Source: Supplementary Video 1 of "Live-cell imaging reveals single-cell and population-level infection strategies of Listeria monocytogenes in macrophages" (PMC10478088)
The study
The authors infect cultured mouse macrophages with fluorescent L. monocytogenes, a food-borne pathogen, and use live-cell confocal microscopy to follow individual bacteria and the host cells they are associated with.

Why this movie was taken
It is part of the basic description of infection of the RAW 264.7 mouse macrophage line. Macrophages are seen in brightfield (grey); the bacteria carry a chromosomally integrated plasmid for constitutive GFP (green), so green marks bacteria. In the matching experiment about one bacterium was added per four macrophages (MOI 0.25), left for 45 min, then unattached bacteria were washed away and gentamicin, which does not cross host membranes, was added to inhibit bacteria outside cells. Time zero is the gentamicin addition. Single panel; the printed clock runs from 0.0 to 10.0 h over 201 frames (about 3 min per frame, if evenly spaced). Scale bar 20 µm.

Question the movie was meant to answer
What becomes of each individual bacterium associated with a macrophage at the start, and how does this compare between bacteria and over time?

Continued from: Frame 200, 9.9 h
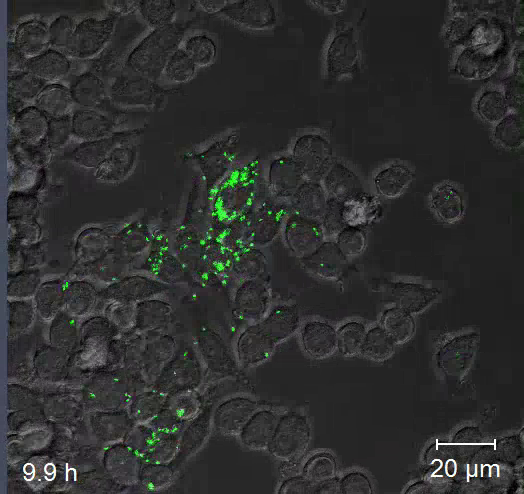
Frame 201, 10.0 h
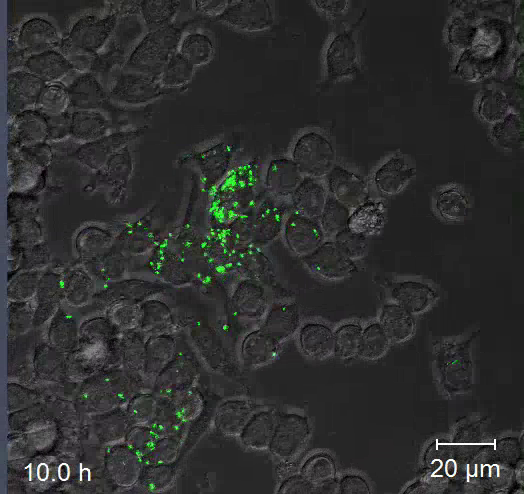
Bacteria in the central lineage end the movie still repositioning within their hosts, in minutes and so without time for meaningful growth. In the pear-shaped macrophage, the arc breaks into a dense tip cap and a one-sided lower group, with fewer bacteria along the opposite border. Those at the left edge draw into a line along host contacts, and a few brighten near the junction beyond. ActA-driven motility fits, though focus or host reshaping could contribute. The bacterium further out keeps its place while the macrophage beside it roughens.

The grainy macrophage stays compact and blebbed without visible GFP; death is likely, but infection need not be its cause. One outlying host spreads around a single short rod; the detached far-end host's faint signal is lost.

The lower-left lineage scatters. Over ten hours, the largest difference between founders was when replication took hold: the central lineage grew from the first hour and seeded many neighbours. The lower-left one stalled from about 2 to 5 h, then increased nearly fivefold, as fast as the central lineage over that time. The heavily loaded main host never visibly lysed. Faint or vanished founders cannot be scored as killed from GFP alone.

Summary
Macrophages engulf *Listeria* into phagosomes that can kill it. From other work, listeriolysin O lets some bacteria escape into the cytosol, where they multiply and use ActA-driven actin motility to reach neighbouring cells. Here, four GFP-positive sites were obvious at 0.0 h, and their fates soon diverged. The bacterium or pair in the central cluster formed a small group by 1.2 h, scattered over adjoining macrophages by 2.5 h, filled much of a pear-shaped host by 5.6 h and kept entering new cells through 10.0 h. A second lineage, growing in the lower-left colony from 1.4 h, stalled from about 2 to 5 h, then increased nearly fivefold. Other signals stayed faint, flickered or were lost. Bacteria regrouped in minutes, faster than division allows, probably by ActA motility. Hosts also moved them: a neighbour took over the far-end bacterium at 3.3-3.5 h, infected macrophages divided at 3.5, 3.9 and 6.2 h (probably also 4.7 h), and migrating hosts carried bacteria away at 8.8 and 9.3-9.4 h. The most heavily loaded host never visibly lysed. Compartment and actin were unlabelled, so escape and motility are inferred.

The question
The movie answers this partly. Founders had very unequal outcomes. The central-cluster founder multiplied early and dominated (0.0-1.2, 2.5, 4.9 and 10.0 h). The upper-left one dimmed from about 0.7 h with only intermittent faint GFP later. The far-end signal did not clearly grow, yet a bacterium could be followed through a change of host (3.4 h), that host's division (6.2 h) and its detachment (8.8 h) to 9.9 h, with gaps. The lower-left time-zero site vanished by 0.1 h, so the lineage growing there may have a different founder. It ended much smaller than the central lineage because it grew late; after 5 h the two increased at similar rates. Bacteria on one isolated macrophage, first seen at 1.2 h, failed to expand. Killing, detachment and focus loss cannot be separated, and four sites are too few to give proportions.

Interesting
1. Growth slowed with time. Central GFP area doubled about hourly until 5 h, then about every 1.8 h, and every 3 h after 6.5 h, ending near two hundred visible bacteria. Crowding or overlap and bacteria outside the optical section exaggerate the slowing; host restriction, nutrient limits or death may contribute. I am fairly confident of slowing, less so of its size. Z-stacks with a division-dilution reporter would test this.

2. Infected macrophages kept dividing, and daughters shared the bacteria. In the lower-left host, bacteria moved to the periphery of the rounded cell, then to the cleft between daughters (3.6-4.2 h). In epithelial cells *Listeria* prolongs mitosis through ActA and InlC (PMC7354435); whether it does so here is unknown. Division therefore adds infected cells without ActA spread, which matters when counting transfers. The divisions are clear, exact inheritance less so. Labelled host membranes and an *actA* mutant would separate the routes.

3. Visible load did not predict host death. The pear-shaped macrophage stayed intact, while a macrophage without visible GFP became a compact, blebbed mass by 9.9 h. RAW 264.7 cells lack ASC (PMC6763728), which could blunt inflammasome death. That link is speculative, the observation rests on single cells, and two daughters at 6.5 h looked rough yet recovered. Propidium iodide and annexin V, with ASC-restored cells, would test it.

4. Faint GFP repeatedly vanished and returned on poorly infected hosts. This could mark non-growing bacteria in vacuoles or on the surface, but focus shifts or new arrivals are possible; confidence is low. Z-stacks with LAMP1, an outside-only antibody and a viability reporter would distinguish them.

